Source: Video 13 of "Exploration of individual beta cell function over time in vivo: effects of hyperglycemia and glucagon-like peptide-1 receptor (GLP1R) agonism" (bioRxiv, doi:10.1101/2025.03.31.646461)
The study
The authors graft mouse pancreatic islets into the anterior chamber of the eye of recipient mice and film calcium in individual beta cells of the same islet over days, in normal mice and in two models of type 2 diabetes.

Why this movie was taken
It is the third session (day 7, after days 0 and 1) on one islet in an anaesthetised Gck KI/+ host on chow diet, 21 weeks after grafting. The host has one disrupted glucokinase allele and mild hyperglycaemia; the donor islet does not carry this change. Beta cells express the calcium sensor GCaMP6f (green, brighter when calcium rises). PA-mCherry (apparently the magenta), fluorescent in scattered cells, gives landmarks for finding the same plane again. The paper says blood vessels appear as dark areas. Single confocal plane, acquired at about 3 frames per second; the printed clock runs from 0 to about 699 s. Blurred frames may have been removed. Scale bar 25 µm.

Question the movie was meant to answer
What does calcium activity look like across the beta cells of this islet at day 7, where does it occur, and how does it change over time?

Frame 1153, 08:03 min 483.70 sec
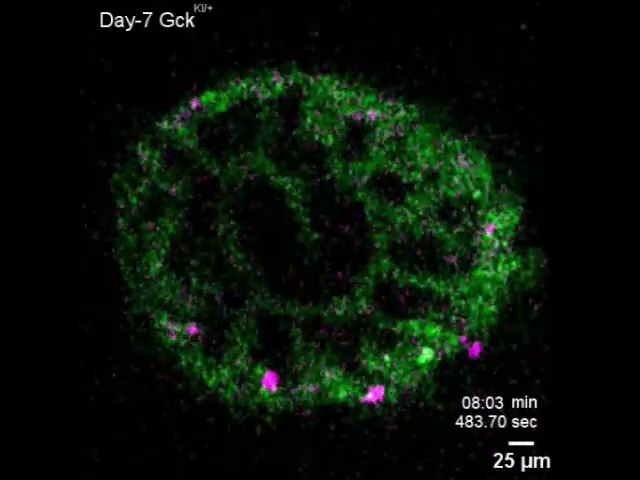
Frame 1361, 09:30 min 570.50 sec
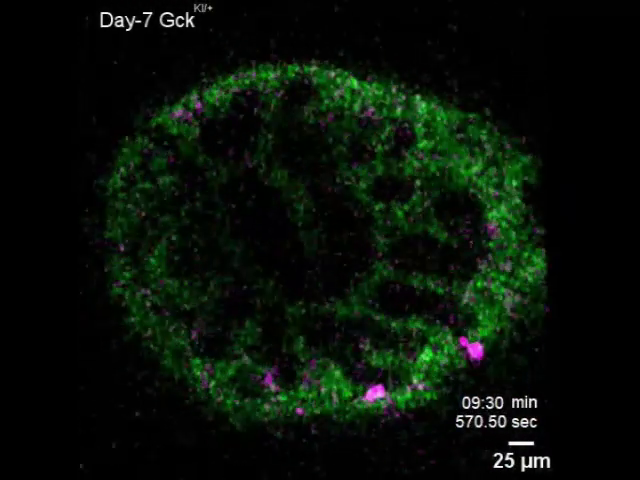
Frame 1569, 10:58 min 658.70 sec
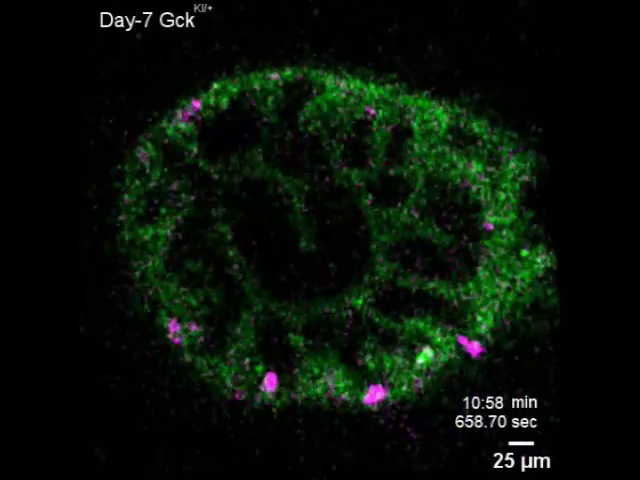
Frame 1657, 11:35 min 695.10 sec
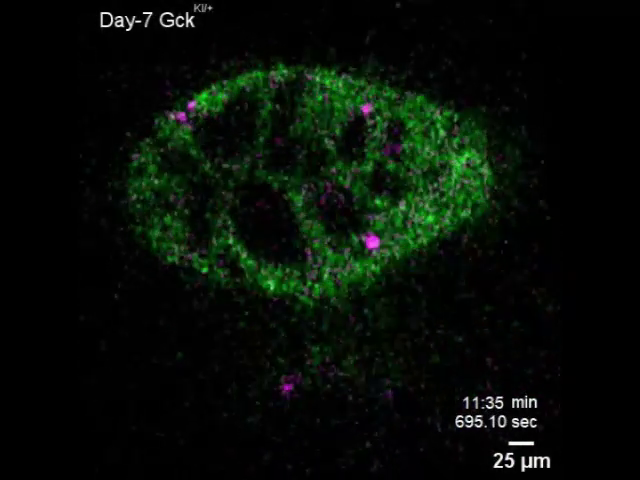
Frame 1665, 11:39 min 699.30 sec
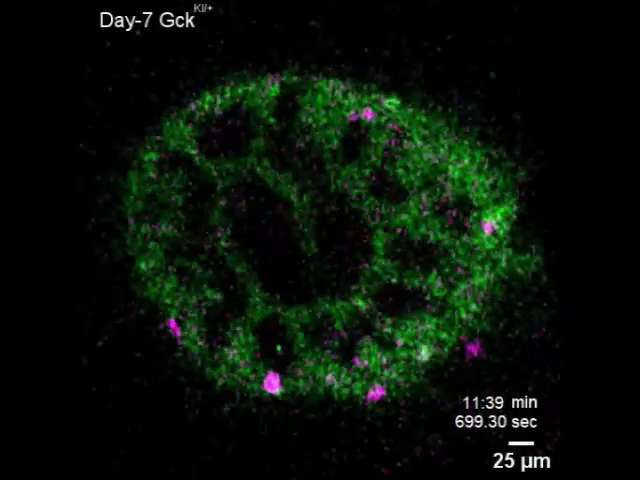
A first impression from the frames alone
A compact cluster of beta cells glows strongly for one displaced moment (about 631 s). Seen in my earlier frame-by-frame reading: when the upper islet jumped in depth, a patch about 35 µm across was far brighter than the tissue around it. The same region was two to four times dimmer when similar depths appeared at 397, 437, 461, 469, 524, 529 and 566 s. The contact sheets do not include this moment. Inference: a small group just outside the plane raised its calcium together while the sampled plane stayed quiet. If so, the islet is not silent; it holds an active island that a single plane misses. Several cells firing together would also mean local coupling works, although the signal does not reach the rest of the islet. One frame cannot give its duration.

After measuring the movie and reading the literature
A patch of islet cells glows off-plane
In one motion-shifted frame, a patch about 40 µm across on the rim of an otherwise quiet transplanted islet glowed brightly; it is probably a small group of insulin cells active on their own, as the paper already describes for these hosts, but a steadily bright object is not excluded.

The test that would decide this finding could not be run. It needs the same depth sampled repeatedly late in the movie, and no frame after 529 s matches well. What follows is therefore a well-confirmed sighting with a probable, not proven, meaning.

An islet grafted in the eye moves with the animal, so a confocal plane can slide to another depth while a frame is being scanned. At 631 s one such slip cut the upper cap of this day-7 islet. A patch about 40 µm across at its upper-left edge glowed about three times brighter than the rest of the cap. It is the brightest smoothed spot in 556 kept frames, green without a matching rise in red or blue.

Seven other frames, at 397-529 s, slipped to closely similar sections, some wider and some narrower. In all seven the place is dim: 92-119 against 230. So the strong patch is 1 of 8 matched frames. Weaker brightening of the same sector shows in three later shifted frames, at 602, 611 and 637 s, and the usual plane fluctuates there at about 680-697 s. The first reader's 'one moment' is thus probably too narrow.

Several results speak against a local active cluster. All these sightings fall in or after a late depth drift. The usual plane is ordinary a second before and after. Residual signals in shifted frames also jump at other rim sites, and the top rim is nearly as serially correlated (0.22 against 0.29). On day 0 a nearby hot spot pulses, but its large pulses belong to events over much of the rim. On day 1 the sector is quiet, and day 8 shows no such spot.

I put local calcium activity at about 60% and a steadily bright structure at about 30%. That several cells took part, fired together or were coupled is untested, as is any link to the host's glucokinase defect.

The kind of event is known. The paper says these islets show abortive waves that do not cross the islet, citing this movie, while its day-7 trace and raster are nearly flat. Earlier eye-graft work named local oscillations and partial waves; light-sheet work showed peripheral wave origins and less reliable single planes. What remains new is this one off-plane instance. It suggests, for this graft only, that silence in the plane need not mean a silent islet; a volumetric recording would decide it.

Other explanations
1. Steadily bright structure (strongly expressing, damaged or calcium-loaded cell) reached only after late drift: about 30%. For: the islet has a persistently bright spot at (428,357), ROI median 125; all strong sightings are at 602 s or later, in or after the drift; no late matched frame exists. Against: matched frames on both the wider and the narrower side of 1504 are dim (7 of 7), and the sector fluctuates in-plane at 680-697 s and on day 0.

2. Scan, splice or stretch artefact: about 5%. Mid-scan motion certainly distorts the outline, but does not explain a threefold brighter patch beside tissue at 65-69.

3. mCherry bleed-through or broad autofluorescence: about 3%. Red and blue 46 and 48 against green 161-201.

4. Part of a wider wave: about 2%. The plane is ordinary at 632-636 s; tissue at other depths was not sampled.

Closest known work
Nearest: PMC8397709 (opened), the same kind of eye-graft GCaMP6f imaging. It defines 'oscillations' at one or several sites that do not advance, and 'partial waves' over a few cells. Same: local events that fail to spread. Differs: in-plane, HFHS and surgery.
PMC11820133 (opened): 3D light-sheet; waves start at the periphery, the origin shifts, and 2D analysis is less consistent than 3D. Differs: isolated islets with full oscillations.
PMC11996457 (source preprint, read through its DOI): abortive waves in this model.
PMC8289414 (abstract only): reduced synchrony in vivo in Robo-deficient islets.
Left as new: only this instance, one off-plane patch in one islet of a GckKI/+ host, in a plane plotted as nearly flat.

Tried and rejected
A fixed-ROI trace alone cannot separate depth from calcium, so I added image matching, chord-width matching and regression on image principal components. Regression leaves outliers at several rim sites in torn frames (1504, 1519, 1537, 1594), so single-frame z-scores were not used as evidence; only serial correlation was, and slow drift could add to that too. A first regression script crashed and was fixed; one request for day-0 frames failed before the movie was opened. Matching the same cells on days 0 and 7 was rejected: registration is approximate and frame 1504 is distorted. Day-8 projections are dominated by motion and the drug response.

